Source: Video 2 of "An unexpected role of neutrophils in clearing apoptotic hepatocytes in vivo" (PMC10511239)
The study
The authors examine human liver tissue, living mouse liver and cultured cells to ask which phagocytes deal with hepatocytes that die by apoptosis under normal conditions, and how they interact with them.

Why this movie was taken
It is one of two live examples of neutrophils and apoptotic hepatocytes in the liver of wild-type mice. The mouse is anaesthetised, its abdomen opened and the right liver lobe exposed, and the tissue is filmed with a Cellvizio confocal miniprobe. Labels were injected intravenously; the methods give about 1 h before imaging. Green: anti-Ly6G antibody, marking neutrophils. Red: Annexin V, marking apoptotic cells. Yellow is where green and red overlap. The colours are stated for the companion Video 1 and the related figure, and are assumed to be the same here. Single panel, one round field of view. Scale bar 50 µm. No clock is printed and the frame interval is not given.

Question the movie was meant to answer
How do the neutrophil and Annexin V signals at an apoptotic hepatocyte change over time in the living liver?

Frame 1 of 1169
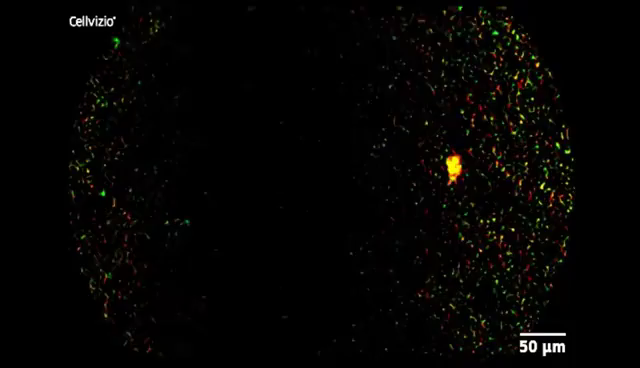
The liver surface here is plates of hepatocytes separated by sinusoids, the leaky capillaries through which neutrophils pass and where resident Kupffer cells sit. Hepatocytes are continually lost by apoptosis in small numbers. A dying cell exposes phosphatidylserine on its outer membrane, which marks it for phagocytes and is what Annexin V binds; anti-Ly6G marks mouse neutrophils. Clearance is usually credited to macrophages, so the experiment asks whether neutrophils engage these corpses and what then happens to both signals.

At the start, an encounter appears to be already under way. One compact body, roughly 15 by 30 µm, carries both labels over most of its area, with an Annexin V-dominated rim and one ragged end. That is about the size of a hepatocyte and larger than a single mouse neutrophil (around 10 µm), so it is probably an apoptotic hepatocyte with one or more neutrophils against or within it. Overlap in this thin optical view cannot tell attachment from burrowing or engulfment, and a cluster of dying, Annexin V-positive neutrophils or bright autofluorescence would also look double-positive.

The surrounding specks are not cells: nearly the same pattern appears in the companion movie, so it belongs to the probe. Two small Ly6G-bright bodies far across the field are not part of that pattern and are probably neutrophils, seen in part, in distant sinusoids. No other neutrophil can be identified beside the complex, and arrival was not captured.

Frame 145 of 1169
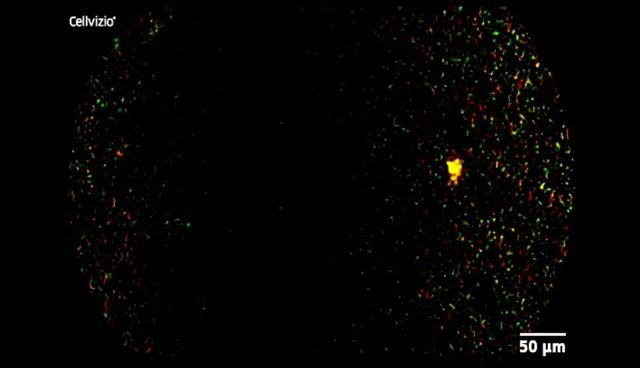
The neutrophil-corpse complex stays together while its Annexin V-dominated rim fades at one end, steadily through the interval. The double-positive margin there recedes by about 4–7 µm and a notch opens, outlined by a faint, ring-like Annexin V signal about 7 µm across with little Ly6G. The opposite, ragged end keeps its extent. Over the whole complex, Annexin V falls by about a fifth and Ly6G by slightly less, most of the Ly6G fall coming early.

Phosphatidylserine-bearing membrane may be being removed or covered at that end, or a neutrophil may be shifting its contact and leaving a remnant or bleb behind. Bleaching and a slight tilt in focus are alternatives. The distant bodies keep their positions, so sideways tissue movement does not explain the recession. They do change in brightness, however: the lower Ly6G body fades in place while an Annexin V-only body about 4 µm across becomes bright in the same far region. That could mean a small change in depth.

The loss is confined to one end and most of the body stays bright, so clearance is at most starting. No separate neutrophil is seen arriving or leaving.

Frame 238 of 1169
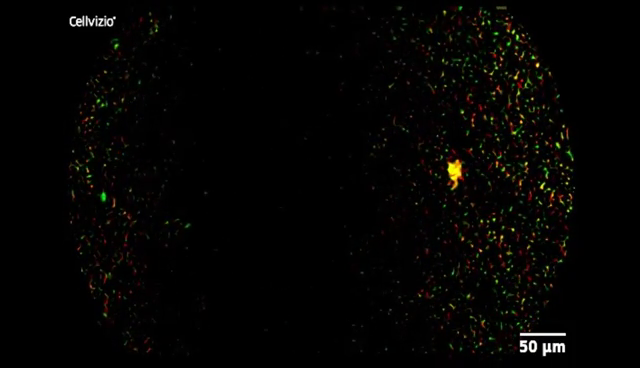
The tissue begins to slip beneath the probe late in this interval, and the complex changes appearance as it does. From about frame 205 its ragged end gives way to a single curved tail roughly 4 µm wide, reaching about 5 µm beyond the old margin. The tail carries both labels, with more Ly6G at its tip. A neutrophil could be extending a protrusion or trailing a uropod with corpse membrane on or under it. But a distant Ly6G-only body reappears about 4 µm farther tailward at the same moment, so tissue movement bringing a different part of the complex into view is at least as likely.

The Annexin V ring at the notch fades almost to the probe's background, continuing the earlier loss of the rim, while Annexin V-dominated patches persist beside the body and tail base. The main body remains bright, with total Annexin V down only about 6% and Ly6G about 5%, so the corpse is not yet cleared.

The distant Ly6G-only body, now about 4 by 9 µm, had been visible at the start and faded before returning. It is probably a neutrophil held in a sinusoid rather than a new arrival, and it has no visible contact with the complex.

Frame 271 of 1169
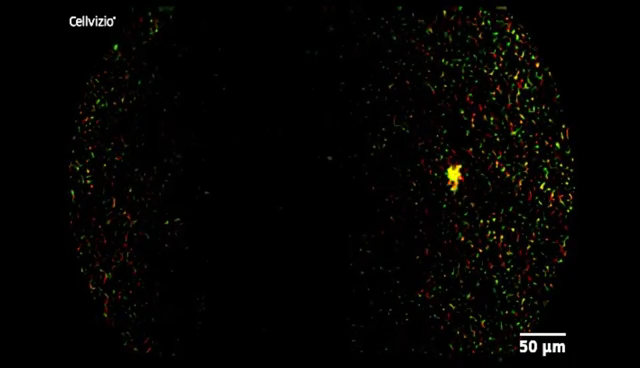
The liver slips tailward beneath the probe by about 4–6 µm in one early step, and the complex goes with it. A distant Ly6G-only body and a distant Annexin V-only body move in the same direction over the same frames, so this is tissue movement, not a neutrophil crawling. It accounts for most of the retreat of the complex's notched end and the advance of its tail. The faint Annexin V arc left behind has the brightness of the probe's fixed pattern, so it is not membrane shed by the corpse.

The body looks shorter and more irregular after the step, with a blunt tail and an Annexin V-dominated patch still beside it. Across the same step, total Annexin V drops by about a tenth while Ly6G rises slightly. A change that sudden, tied to movement, more likely reflects a different part of the complex being sampled than rapid digestion of phosphatidylserine-bearing membrane. The core remains strongly double-positive, so there is no sign that the corpse has been cleared.

The distant Ly6G-only body dims sharply at the step and returns only faintly in its shifted position. It need not have left; it probably moved partly out of the sampled plane.

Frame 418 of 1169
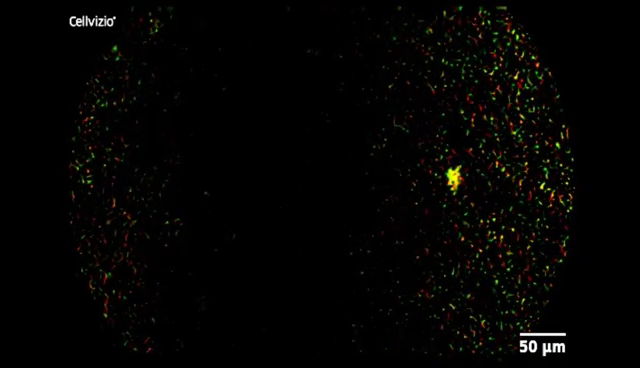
The neutrophil-corpse complex loses Annexin V gradually while its Ly6G is nearly unchanged, so the balance of labels shifts slowly toward the neutrophil marker. Total Annexin V falls by about 14% and Ly6G by about 2%. The notched end thins to a narrow double-positive horn, and a gap roughly 3 µm across near the tail base becomes clearer beside Annexin V-rich signal. The flank away from the persistent Annexin V patch becomes relatively richer in Ly6G.

Annexin V-labelled membrane may be being removed, digested or covered where a neutrophil lies on the corpse. The neutrophil could instead be spreading over that flank, or the Annexin V dye could be bleaching faster. The gap might be a phagocytic vacuole or a space between fragments, but it is close to the smallest detail the probe shows and may only be a weakly sampled spot.

The slow course differs from the previous jump, although the complex and two distant bodies still drift together by about 2 µm, which can alter the outline. Most of the corpse signal persists, and no neutrophil visibly arrives or leaves at the complex.

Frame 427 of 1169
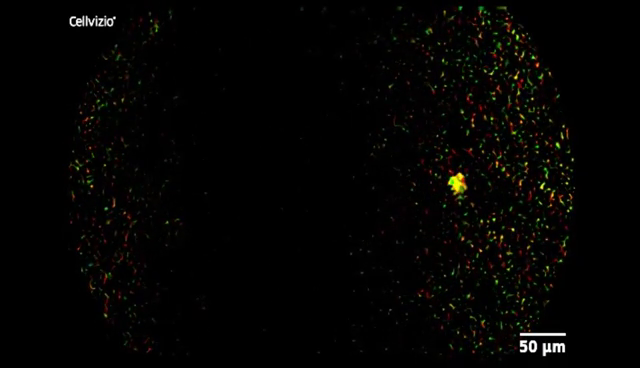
The tissue jumps beneath the probe in two quick steps, carrying the complex about 6 µm tailward and sideways in fewer than ten frames. Distant labelled bodies shift in the same direction during the same jump, so the abrupt rounding of the complex cannot be taken as a neutrophil contracting. First the horn broadens and the gap near the tail base fills in. Then the body shortens and its tail is replaced by a weak, Ly6G-leaning patch.

Both labels become brighter overall, Annexin V by about 15% and Ly6G by about 10%, as expected if more of the complex enters the sampled plane. A Ly6G-rich patch about 4–5 µm across on one flank continues the Ly6G-richer side seen before the jump, and Annexin V dominates a strip along the opposite side. Because that asymmetry travels with the complex, it probably reflects real organisation: a neutrophil mainly on one side, with phosphatidylserine-bearing membrane exposed on the other. The second, dimmer Ly6G patch near the tail base could belong to the same neutrophil or another.

The gap's disappearance with movement weakens the idea of internal breakdown. The core is still strongly double-positive.

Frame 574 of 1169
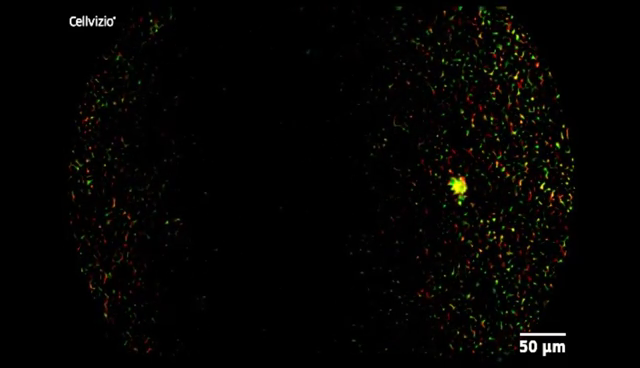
The tissue finishes its slip within about the first 12 frames, after which the neutrophil-corpse complex stays in place with an almost constant outline. That last few micrometres of movement accounts for much of the apparent loss at the notched end. The tail-side stalk and its double-positive bead, about 4 µm wide, brighten during the same movement and then persist. They may be a protrusion carrying corpse membrane or a small apoptotic fragment already attached to the complex, but the timing does not support a neutrophil actively extending again.

Through the still period that follows, the Ly6G-rich patch remains distinct on its flank and Annexin V remains strongest at a cap on the other side of the notched end. The labels therefore stay partly sorted, consistent with a neutrophil lying to one side of the corpse. Total Annexin V falls by about 14% while Ly6G hardly changes. This gradual shift could mean removal or covering of phosphatidylserine-bearing membrane, or faster bleaching of Annexin V.

The stable outline and bright Annexin V in the core show that the corpse is not cleared.

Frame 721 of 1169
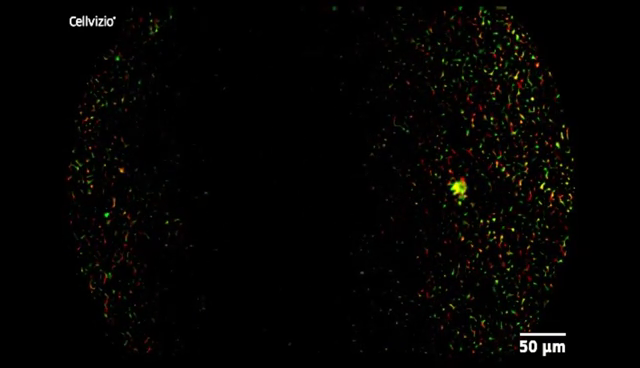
The neutrophil-corpse complex fades and shrinks while staying in place, with both labels falling together. Annexin V drops by about 28% and Ly6G by about 25%, mostly in the second half of the interval. The Ly6G-bearing lobe at the notched end recedes by about 5 µm, leaving a faint Annexin V ring about 6 µm across beside the brighter Annexin V cap. Part of that ring coincides with the probe's fixed pattern, so only its excess brightness could be a bleb or corpse remnant. Within the body, a dimmer, Ly6G-leaning area opens near one flank, and the stalk weakens so that the terminal bead looks more separate.

A neutrophil may be withdrawing that lobe as the corpse is broken down locally. But loss of both labels in near proportion fits part of the complex leaving the sampled plane equally well, and bleaching of Annexin V alone would not produce it.

Supporting a change in depth or tilt, a distant Ly6G-rich body and a distant Annexin V-only body, each about 4 µm across, brighten strongly over the same frames. The Ly6G body was already faintly visible there, so it did not newly arrive. The remaining core is still strongly double-positive, so clearance is at most partial.

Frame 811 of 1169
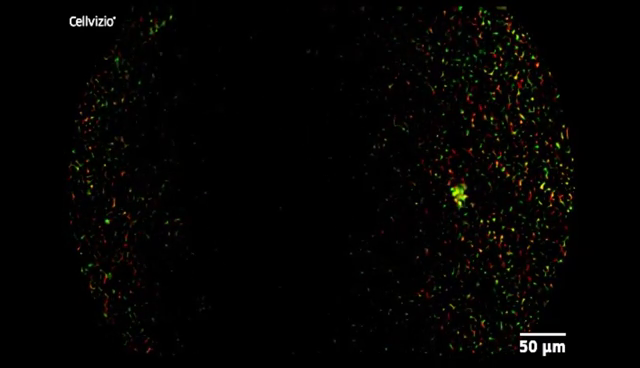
The neutrophil-corpse complex dims slowly at first, then is carried about 5 µm tailward when the tissue slips again near frame 793. Distant Ly6G and Annexin V bodies jump the same way at the same time, so the apparent transfer of mass toward the tail is largely displacement. The bead merges with the body at this step, showing that it belonged to the same complex, although movement rather than regrowth probably joined them in the image.

The Annexin V cap fades during the quiet period, before the movement, which may mean that phosphatidylserine-bearing membrane was removed or covered there. The cap and ring sites then drop close to the probe's background. Total Annexin V falls by about 24% and Ly6G by about 19% over the interval, so part of the loss affects both labels and could be focal.

The core now appears as lumps about 4–6 µm across with dimmer clefts and Ly6G-leaning signal along the notched-end margin. The corpse may be breaking into apoptotic bodies among neutrophil processes, but lumps this small, appearing mostly at a tissue slip, may be sampling by the probe. Double-positive signal remains, so clearance is still incomplete.

The distant Ly6G-rich body moves with the tissue and does not approach the complex.

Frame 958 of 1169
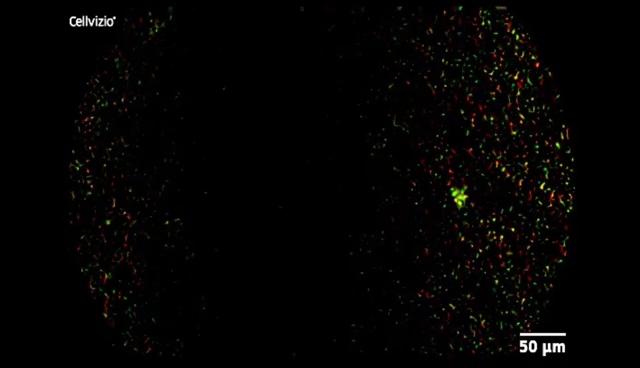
The neutrophil-corpse complex continues to lose Annexin V faster than Ly6G, by about 21% against 11%, so neutrophil marker increasingly dominates what remains. At its notched end, the lumpy margin opens early in the interval into a V-shaped cleft roughly 5–7 µm deep, flanked by a Ly6G-rich lobe and a narrower, mixed arm. By about mid-interval this shape is established, and it then changes little. Strong overlap is concentrated toward the tail, where the bead remains joined to the body.

A neutrophil may be spreading two processes around a space left by removed corpse material, or two neutrophils may be parting. The label shift would fit phosphatidylserine-bearing membrane being removed or covered, but faster Annexin V bleaching would give the same trend. The tissue also drifts about 2 µm in this interval, moving the complex and distant bodies together, so the cleft may partly be a different section through an unchanged complex. It is weak evidence for fragmentation, and the double-positive remainder shows that clearance is still incomplete.

The distant Ly6G-rich body fades while drifting with the tissue, giving no evidence of recruitment to the corpse.

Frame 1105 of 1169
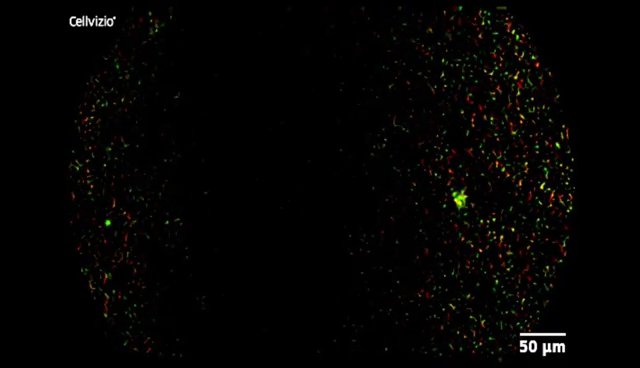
The neutrophil-corpse complex becomes more compact in view as the tissue makes one last small shift near its first third, and then holds almost still. The Ly6G-leaning lobe and arm at the notched end dim at that shift, making this end recede by roughly 3–4 µm. The arm does not withdraw steadily afterwards: its tip flickers, and this moment falls in one of its dim phases. The clefts within the core partly close, giving a more continuous double-positive mass, while a small dim gap remains near the tail-side flank.

A neutrophil gathering its processes over the remaining corpse would look like this, but the timing favours a small change in the part being sampled. The partial re-merging weakens the case for permanent fragmentation.

Total Annexin V falls by about 11% while Ly6G is unchanged. Membrane removal or covering would fit, as would bleaching of Annexin V; the signal that persists excludes neither. Nothing here shows completed clearance.

The distant Ly6G-rich body drifts about 1 µm the same way and brightens to about 6–7 µm across at the same shift. It is probably a neutrophil, or part of one, retained in a sinusoid, with no recruitment to the corpse.

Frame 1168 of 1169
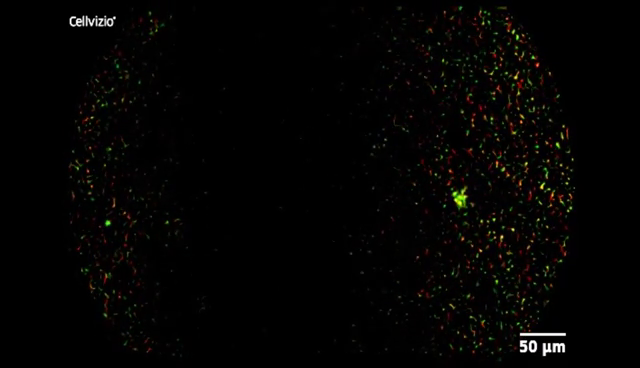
The neutrophil-corpse complex and the tissue around it are essentially still in this last interval. The narrow arm at the notched end brightens within about a dozen frames, so that it seems 3–4 µm longer, then dims and flickers again. This is a brief variation in signal rather than a neutrophil protrusion that extends and stays out. The tail end and body change little, and total Annexin V and Ly6G each vary by only a few per cent.

The movie ends with the encounter unresolved. The complex has shortened from about 30 µm to a body near 20 µm including its arm, and the Annexin V-dominated rim seen at the start is gone. Total Annexin V is down by nearly four-fifths and Ly6G by about half. This fits partial removal or covering of phosphatidylserine-bearing membrane by an associated neutrophil, but bleaching, focus and tissue movement contribute to an unknown extent, and engulfment is not shown. Annexin V still overlaps Ly6G, so complete clearance is not shown either.

The distant Ly6G-rich body stays in place, and no recruitment to the corpse is seen.

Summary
Dying hepatocytes expose phosphatidylserine, which Annexin V binds; Ly6G marks neutrophils that may engage them. No clock is given, so times are frame numbers. At frame 1 one body of about 15 × 30 µm already carries both labels, probably a neutrophil–corpse complex. It loses its Annexin V-dominated rim by about 240, looks compact with a tail by 440, fades in both labels from about 600 to 811, and is about 20 µm long at 1168. Above background, its Annexin V falls by about 78% and its Ly6G by about 47%.

The complex moves about 34 µm past the specks, but the tissue moves with it. The specks belong to the probe, since nearly the same pattern appears in the companion movie. Labelled bodies across the field shift in the same direction, in steps near frames 205–255, 420–440 and 793. Most abrupt changes of shape happen at these slips; between them the outline changes slowly.

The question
The movie answers partly. Ly6G and Annexin V overlap from the first frame to the last, while the Annexin V-to-Ly6G ratio falls from about 1.4 to 0.6. Much of that decline is gradual and continues while the tissue is still, as at 271–417 and 440–573, although one drop falls at a slip near 249. This fits removal or covering of phosphatidylserine-bearing membrane by an associated neutrophil. Bleaching of Annexin V would give the same trend, and early Annexin V saturation hides part of its loss. The movie does not show the neutrophil arriving, a boundary between two cells, engulfment or completed clearance. The hepatocyte identity of the corpse rests on size alone. A dying neutrophil cluster remains possible, and Annexin V can also label non-apoptotic myeloid cells, as shown in mouse retina [PMC11628321].

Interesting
1. The apparent journey of the complex is tissue movement. A distant Ly6G body travels about 32 µm and a distant Annexin V body about 26 µm the same way, so there is no evidence of crawling. Confidence is high for shared movement; small independent motion cannot be excluded. Label sinusoids or hepatocyte borders as tissue landmarks and align to them.

2. Annexin V arcs and spots left along the path match the probe's fixed pattern in place and brightness, so they are not corpse deposits. Confidence is high. The faint rim that fades over frames 1–237 was brighter than that pattern and is a better candidate for real membrane loss. Film an Annexin V-positive corpse without a neutrophil at the same laser dose to measure bleaching.

3. A Ly6G-richer flank opposite an Annexin V-richer side survives the large slip at 420–440 and lasts until about frame 610. This suggests a neutrophil lying on one side of the corpse. Confidence is moderate for the asymmetry and low for the cell boundary, because fibre spacing limits the detail such probes resolve [PMC6179396]. Changing tails and lobes do not by themselves show a motile neutrophil. Use a neutrophil membrane or actin reporter with fast z-stacks.

